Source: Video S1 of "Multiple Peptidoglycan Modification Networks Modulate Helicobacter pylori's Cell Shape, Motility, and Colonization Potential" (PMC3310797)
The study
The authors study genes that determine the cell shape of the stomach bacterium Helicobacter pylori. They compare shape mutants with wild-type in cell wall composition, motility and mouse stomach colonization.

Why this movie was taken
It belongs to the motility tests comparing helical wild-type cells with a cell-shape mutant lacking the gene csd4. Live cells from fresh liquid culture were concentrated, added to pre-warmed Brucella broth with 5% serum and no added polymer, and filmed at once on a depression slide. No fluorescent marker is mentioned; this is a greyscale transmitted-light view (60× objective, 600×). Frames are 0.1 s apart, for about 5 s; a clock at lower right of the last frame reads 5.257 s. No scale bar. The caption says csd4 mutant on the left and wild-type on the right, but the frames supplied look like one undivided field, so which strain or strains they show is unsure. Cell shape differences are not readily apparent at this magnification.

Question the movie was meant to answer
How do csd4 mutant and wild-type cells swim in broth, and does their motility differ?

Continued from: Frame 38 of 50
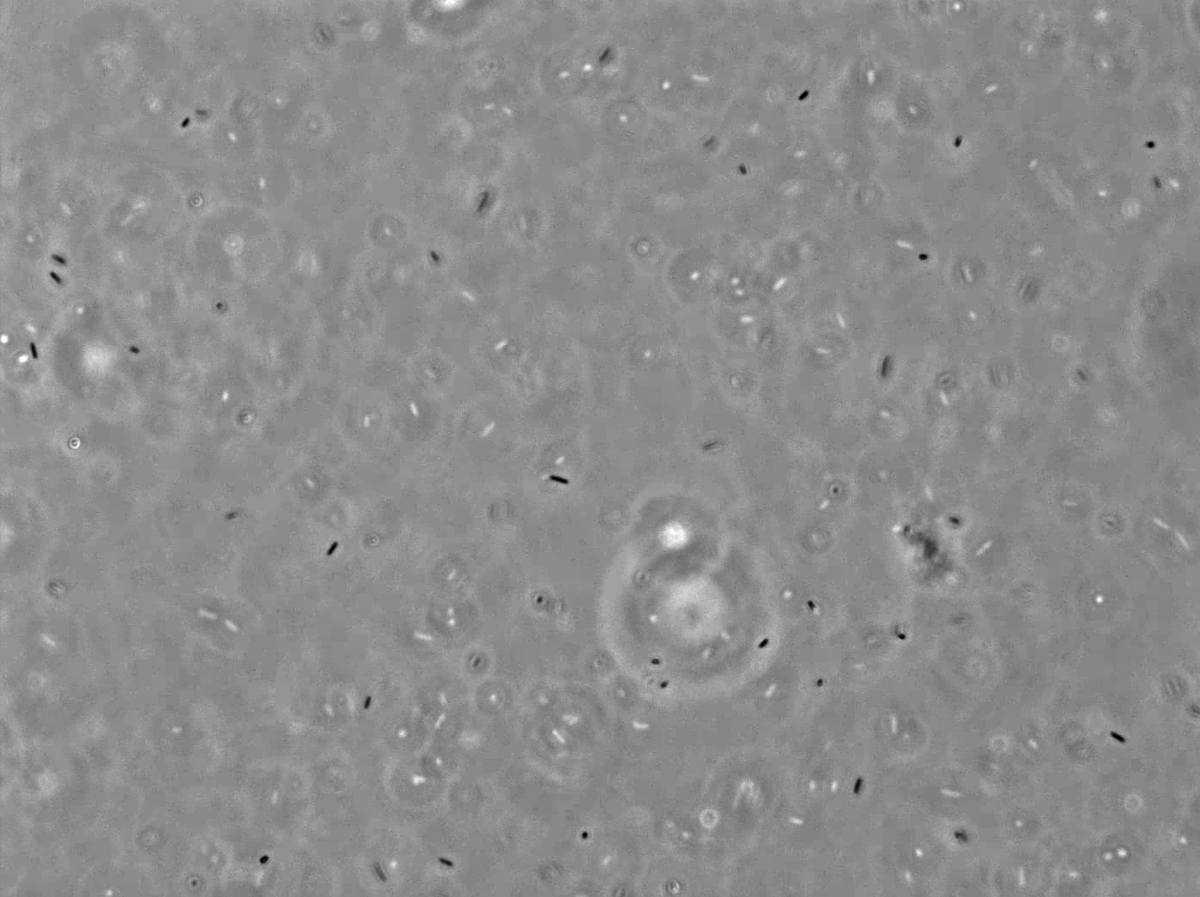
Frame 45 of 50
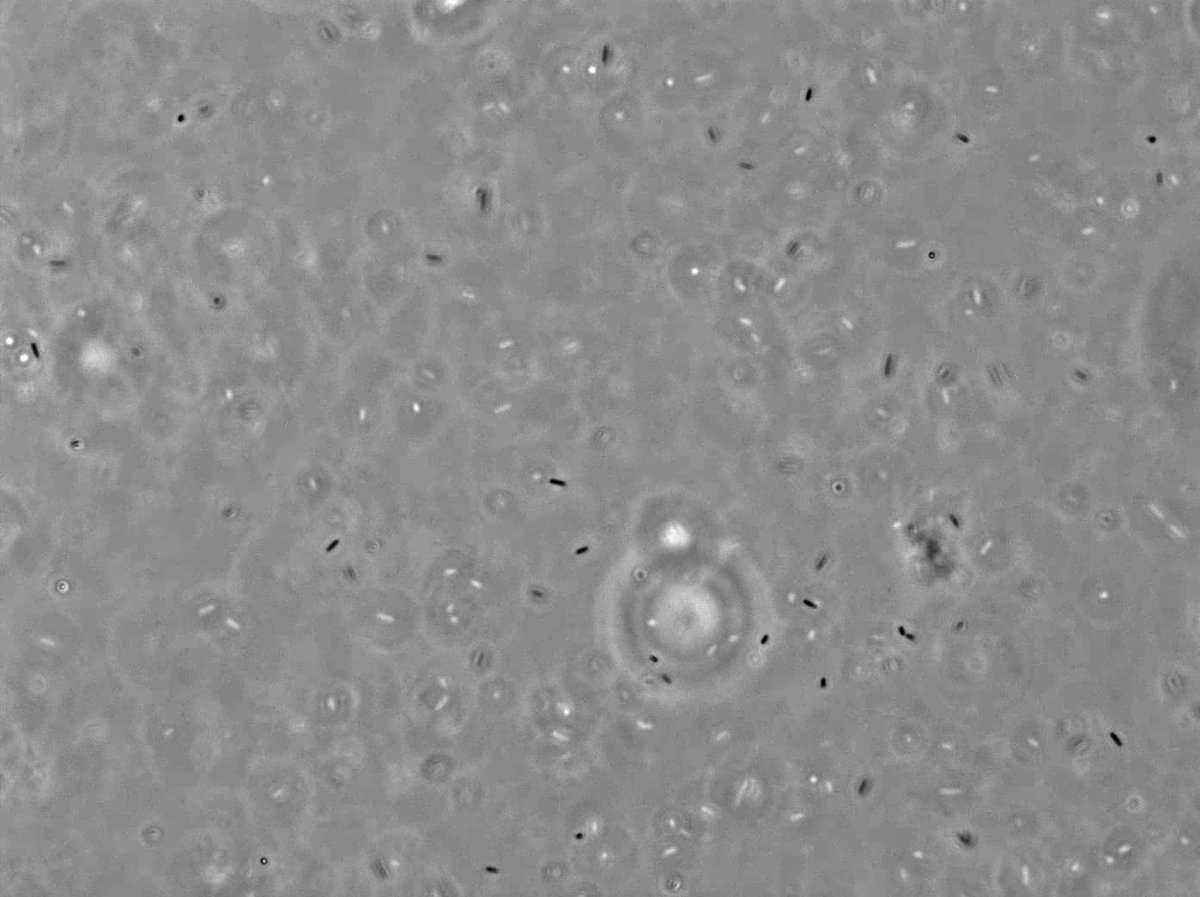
The swimmers' motors keep up steady drive, and their speed differences persist. The fast cell at lower left continues upward for another 0.7 s at roughly 12 body lengths per second, although its path curves and it blurs out of focus. The slower rod near the bottom still advances at about 4 per second. Because each cell keeps its own pace across these two intervals, the difference probably reflects thrust, or how level each swims, more than momentary fluctuation.

Left of the ringed object, another swimmer passes an almost stationary cell, sharpens into a dark rod, and bends its path with its body at about 5 per second. The cell above that object carries on at its earlier rate but fades further. I see no reversal in these runs.

At far left, the swimmer that drew beside the lone rod crosses its end and blurs into a ring on the other side, confirming a pass through focus rather than division. Near the aggregate, a compact dark spot unfolds into two jointed rods, probably a linked pair tipping from end-on to side-on, while most other cells only tilt. Strain remains undetermined.

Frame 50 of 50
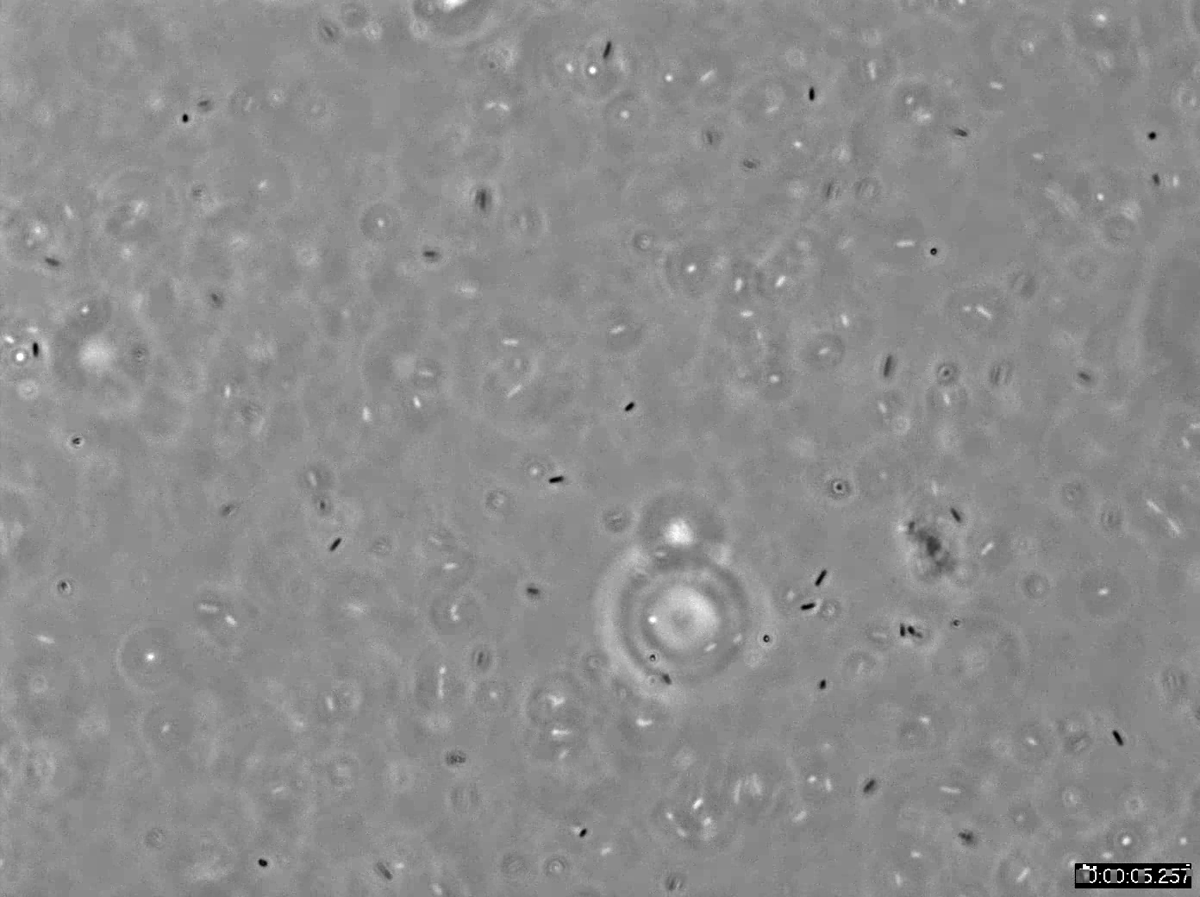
The flagellar motors of the swimmers run steadily to the end of the clip, while most neighbours still only jitter or pivot. Left of the ringed object, the swimmer followed earlier keeps its heading at about 5 body lengths per second and fades into a ring, while a second cell above it sharpens into a dark rod on a similar heading and pace. Their opposite focus changes suggest slanted paths, not a start or stop.

Farther left, the fast cell that climbed from lower left sharpens again, overlaps a stationary rod for a frame, emerges beyond it and fades, now at roughly 9 per second. The rod stays put, so these cells neither stick nor ride a shared current. Near the aggregate, a blurred cell sharpens and swims up beside the jointed pair, where it lies alongside in the last frames; whether it sticks there cannot be told. Two rods at the ringed object's lower rim and right side shrink to dots in place, consistent with tipping end-on.

I saw no clear reversal in about 5 s of film. Most estimated runs fall near 4 to 12 body lengths per second, but with strain unresolved, this field shows working motility without testing whether loss of Csd4 changes it.

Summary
*H. pylori* swims by turning polar flagella with proton-driven motors (known from other work), while its body counter-rotates. In this field a minority of cells swam and most only jittered or pivoted. The non-swimmers' mean square displacement grew roughly in proportion to time over about 2.5 s, as Brownian motion predicts. Swimmers were moving from the first frames and continued to the final clock reading of 5.257 s. They took diverging headings, while the field drifted less than one body length in the whole clip, so flagellar thrust, not flow, carried them.

Most tracked runs were near 3–9 body lengths per second, with a median of about 5 by the clock's 0.107 s per frame. A few cells reached about 12, including one followed from roughly 3 to 4.7 s. Another slowed from about 6 to 4 near 3.4 s. Other work reports 17 ± 12 µm/s for cells 2.3 µm long in broth (PMC10058440), which spans this range. Some paths curved, several bodies rocked almost every frame as they advanced, and many swimmers crossed the focal plane. I saw no clear reversal, and most swimmers that met a neighbour passed it and swam on.

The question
The movie partly answers how the cells swim but does not show whether loss of Csd4 changes motility. Frames 16–28 and 33–45 show it best: sustained runs, rocking bodies, and a twofold or larger spread of speeds between cells. Frame 50 shows runs continuing to the end.

No frame identifies a strain. The field has no dividing line, and swimmers cross its middle, so its left and right halves are not separate strains; their median speeds are also alike. Elsewhere, helical shape gave only about a 7–20% speed advantage over straight-rod mutants (PMC10058440). That is far smaller than the spread seen here, so a comparison needs labelled fields and many tracks per strain. Thin broth also leaves untested whether a helical body helps in viscous, mucus-like medium.

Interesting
1. Swimmers and diffusing cells share the same broth. Non-swimmers may have idle motors or flagella lost during concentration. The mixture is clear, but its proportion is uncertain because swimmers leave focus. Flagellar staining with tracking, alongside a motor-dead control and unconcentrated cells, could separate these causes.

2. Some cells stay together in pairs. One left of the ringed object remains close through the clip while its angle changes, one near the aggregate unfolds between frames 38 and 45, and one above the aggregate travels as a unit from frame 1 to about 14. They may be late-dividing cells with unfinished wall separation, or cells stuck together. I am moderately sure they are linked and unsure how. Membrane and wall dyes, or longer growth imaging, would test this.

3. Individual swimmers differ in speed and show no visible reversal, although the species is known to run, reverse and reorient. Flagellar number, motor output or swimming angle could explain the speeds, and short tracks could hide rare reversals. Confidence is low to moderate. Longer three-dimensional tracking, with flagella counted on the same cells, would help.

